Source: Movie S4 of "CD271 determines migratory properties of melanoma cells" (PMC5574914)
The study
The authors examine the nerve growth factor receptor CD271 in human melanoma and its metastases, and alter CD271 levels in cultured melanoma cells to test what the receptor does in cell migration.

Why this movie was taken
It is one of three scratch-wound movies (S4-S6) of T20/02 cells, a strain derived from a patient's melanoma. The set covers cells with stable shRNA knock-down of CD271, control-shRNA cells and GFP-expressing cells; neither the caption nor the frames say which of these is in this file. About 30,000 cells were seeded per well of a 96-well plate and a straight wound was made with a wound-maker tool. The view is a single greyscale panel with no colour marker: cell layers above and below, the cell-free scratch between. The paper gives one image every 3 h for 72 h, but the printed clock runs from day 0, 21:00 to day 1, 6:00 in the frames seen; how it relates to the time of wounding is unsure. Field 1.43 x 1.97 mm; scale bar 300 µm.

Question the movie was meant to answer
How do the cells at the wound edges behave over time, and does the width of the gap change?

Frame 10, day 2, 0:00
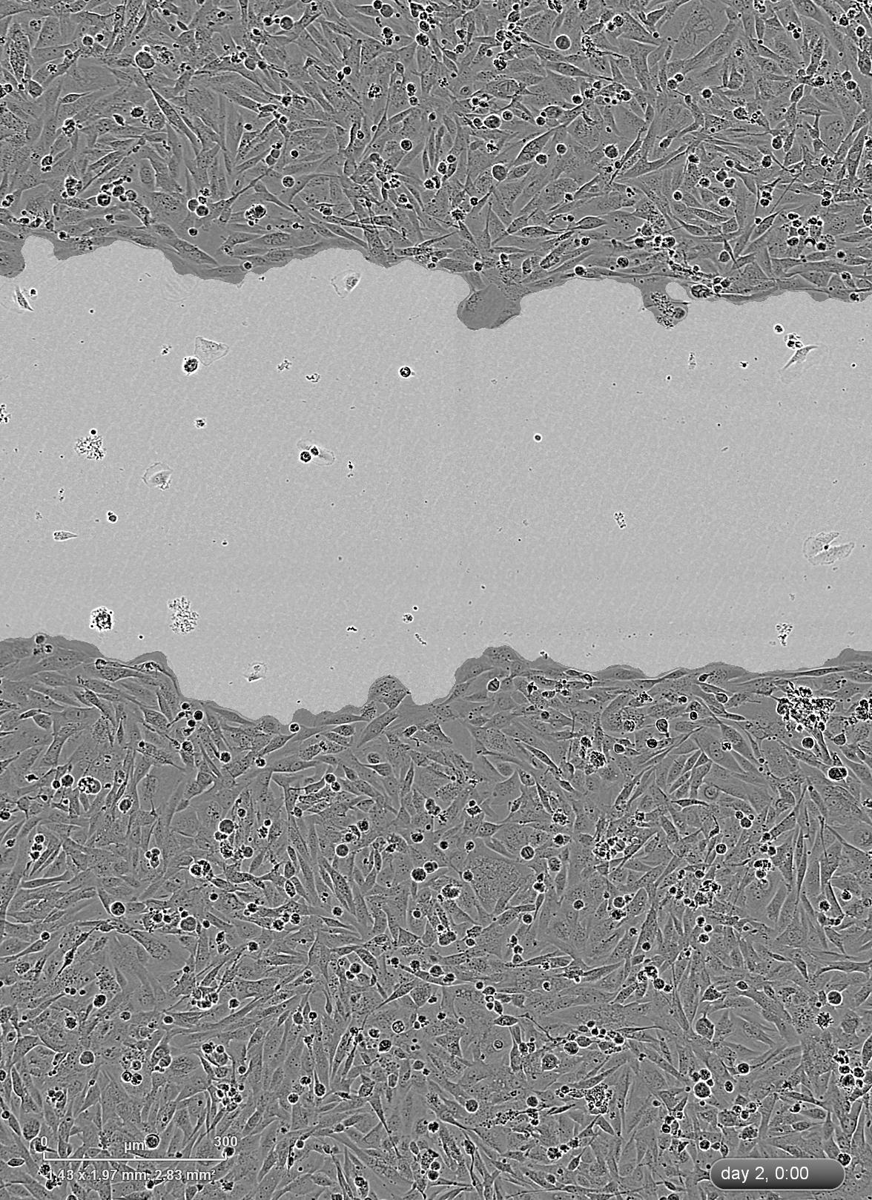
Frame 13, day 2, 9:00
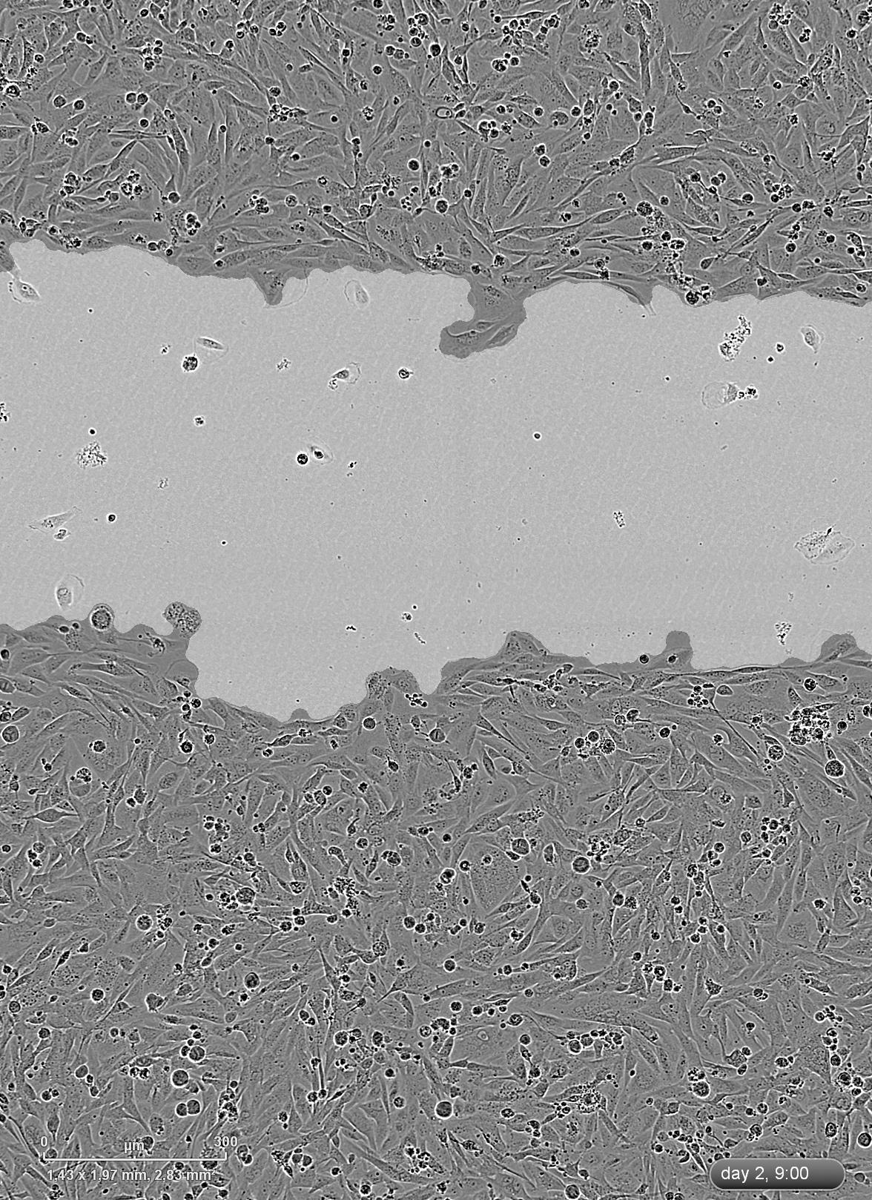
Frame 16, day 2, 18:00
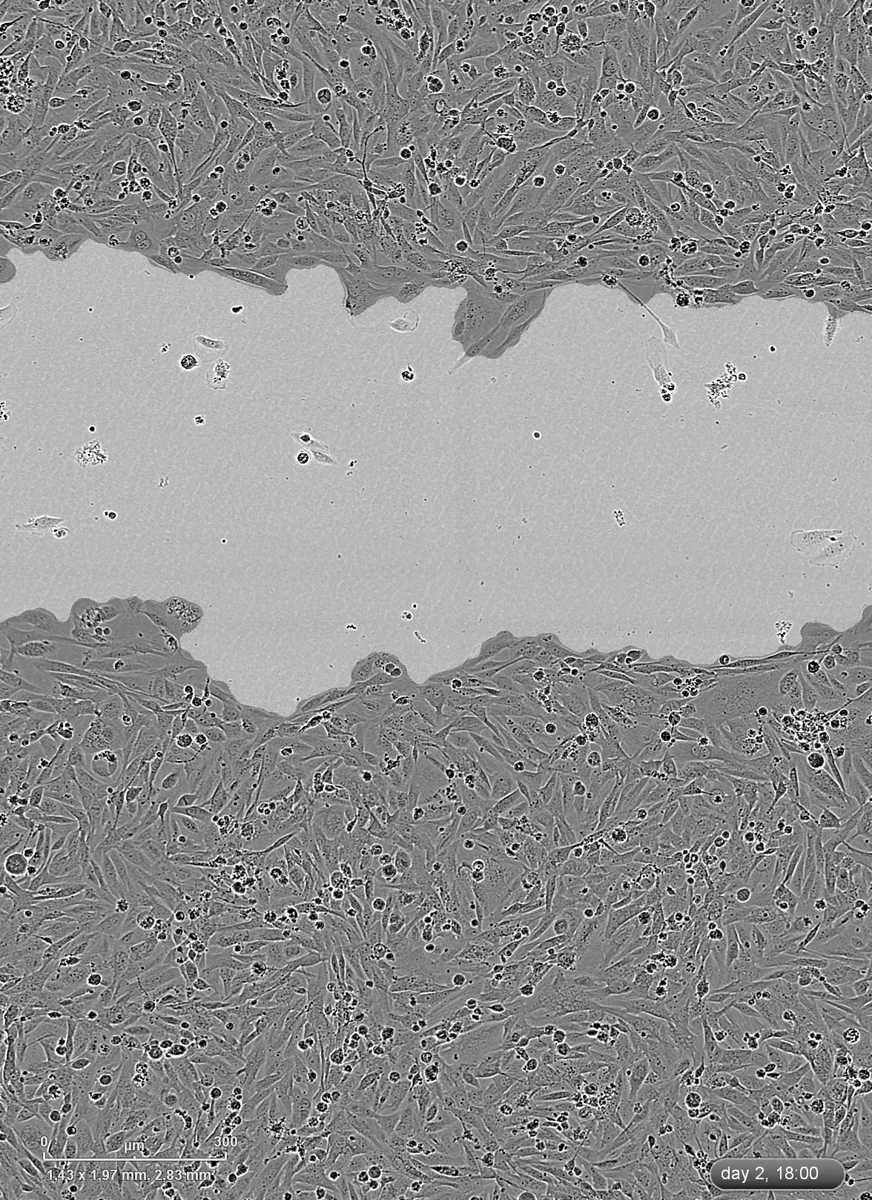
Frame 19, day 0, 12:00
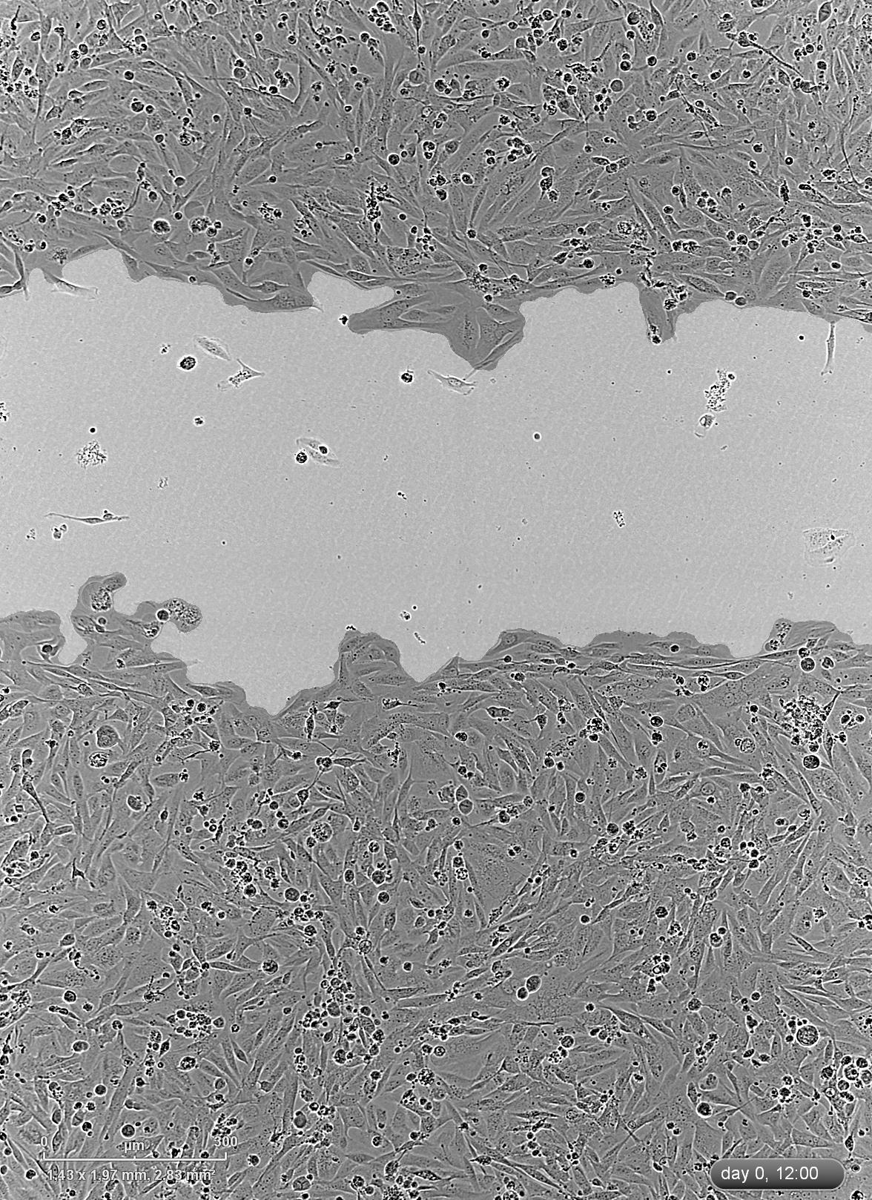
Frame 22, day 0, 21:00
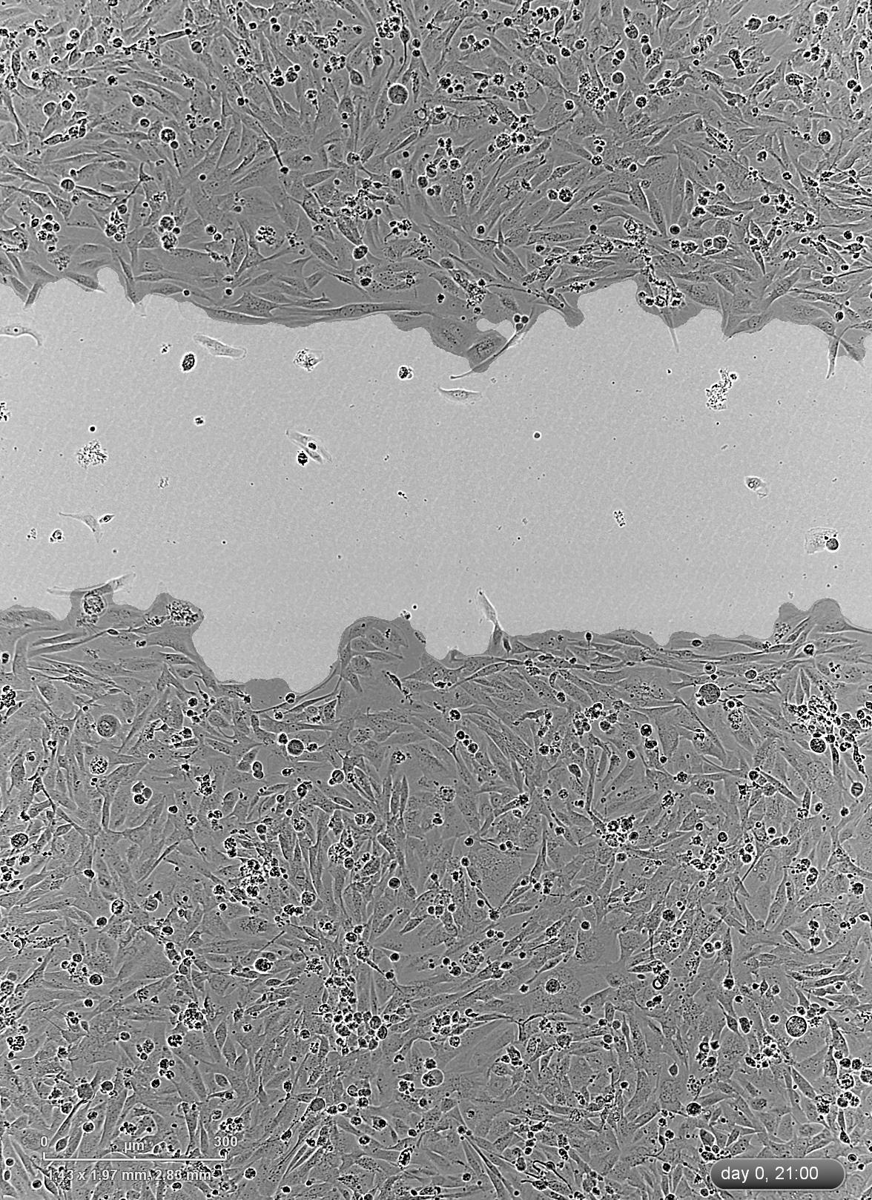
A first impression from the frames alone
A crawling cell may leave a residue that stays fixed for about 45 h. Frames: a loose spread cell moves up through this part of the gap in frames 8-10. At about the place it occupies in frame 10, a small wavy mark is visible from frame 11 to the end; I cannot see it there before the cell arrives. Established: migrating cells can leave retraction fibres, migrasomes or adhesive membrane on the substrate. Inference: the cell shed material that stayed stuck down. It could also have dropped carried debris, or a floating particle could have settled there. The notes do not mention it, and a persistent footprint could affect later cells.

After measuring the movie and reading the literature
A crawling melanoma cell leaves a lasting scrap
In one of 13 checked cell visits, a loose melanoma cell crossing the scratch left behind a scrap about 20 µm across that then stayed fixed for the remaining 42 hours; whether it was debris the cell had carried or part of the cell itself cannot be decided.

What cannot be tested comes first: with no label and one image every 3 h, the movie cannot say what the scrap is made of or how it was released. It is one event from one cell, and the other scratch movies cannot test repetition: S5 closes too fast and S6 is fluorescence.

The observation itself is correct. A few loose cells crawl over bare plastic between remnants of dead cells. The site is bare in frames 1-9 (correlation with the later mark 0.14-0.24), covered by a loose cell in frame 10, and then carries the same two-stroke mark in frames 11-25 (0.92-0.98), shifting by a quarter of a pixel at most. It is about 20 µm across. It is seen for 42 h after the cell has left, taking the paper's interval because the printed clock restarts.

Frame 10 links the mark to the cell: a refractile clump is on the cell's rear about 3 px from the later mark. Particles do land elsewhere without a cell, but look compact and dark. That this cell delivered the scrap is therefore a strong inference.

Its origin is nearly an even choice. Carried debris is suggested by other loose cells: five flat remnants disappear when a cell is on, touching or beside them, and one such cell then carries a similar bag for three frames. Against it, I found no remnant missing along this cell's approach, the patch it passed is unchanged, and in frames 7-9 it was no darker than other loose cells. Its own contacts with debris come later. Own material is suggested by granules in the cell and the concentration of dark signal in the rear clump (1541 against 769), but this index is not mass. I put carried debris at 50% and own material at 43%.

Leaving a residue is rare here: 1 of 13 eligible visits, which are not 13 separate cells. Migrasomes are 0.5-3 µm, too small to be this body alone.

The paper measures wound width only; Fig. 3B cannot resolve the mark. The nearest paper opened shows melanoma lines engulfing dead cells, in fixed samples; others show clearing of debris by migrating cells and tumour-cell vesicle trails. What is left as new is a single set-down of one package. It is a small, real and rather ordinary event. Images every few minutes with a membrane dye and a dead-cell label would decide.

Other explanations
1) The cell's own material (rear cytoplasm, vacuole or residual bodies), about 43%. For: dark granules present in frames 7-9, most dark signal in the rear clump in frame 10, no outside source found. Against: total dark index in frame 10 (2334) is ordinary, the index is not a mass measurement, and only 1 of 13 visits leaves such a mark. 2) Migrasomes or retraction fibres alone, about 3%: migrasomes are 0.5-3 µm, the mark is about 20 µm, and no fibres are visible at this resolution. 3) A particle settling from the medium, about 3%: two sizeable landings at cell-free sites occur, (386,459) frame 18 and (402,495) frame 19, but are compact and dark, and here the clump was on the cell first. 4) Drift, display or compression artefact, below 1%: drift 2.4 px or less, mark fixed relative to other debris.

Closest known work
Nearest opened: PMC10453162, twelve melanoma lines engulf dead cells of their own kind (2.2-13% of adherent cells); same debris uptake, but fixed samples and no set-down. PMC5691206 (opened): migrating cells clear particles and debris from a substrate; same pick-up, no set-down. PMC9091308 (opened): breast cancer cells leave hyaluronan- and vesicle-rich trails; same left-behind idea, but continuous and marker-proven. PMC9786993 (opened) and PMC11473597 (opened): migrasomes, about ten times smaller. PMC6695441 (search abstract only): non-professional phagocytosis in normal cells. Left as new: one unlabelled case of a crawling melanoma cell leaving a single 20 µm package that stays 42 h.

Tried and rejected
Mark present before the cell: rejected. Landing from the medium: unlikely. Clump torn from the flat patch at (185,610): rejected. Source elsewhere on the approach, frames 4-9: none found, which speaks against carried debris. Cell unusually loaded before the deposit: not so. Residue as a general rule: 10 of 13 visits left nothing; of 3 flagged, (170,547) is a tiny speck from this same cell, (352,379) is changing specks and another passing cell, and only (156,472) is real. Rearrangement of the patch at (91,443) as proof of handling: weakened, since its correlation was also only 0.54-0.59 in frames 1-3. Effect on later cells: not tested; no cell was seen to reach the mark in the frames viewed.

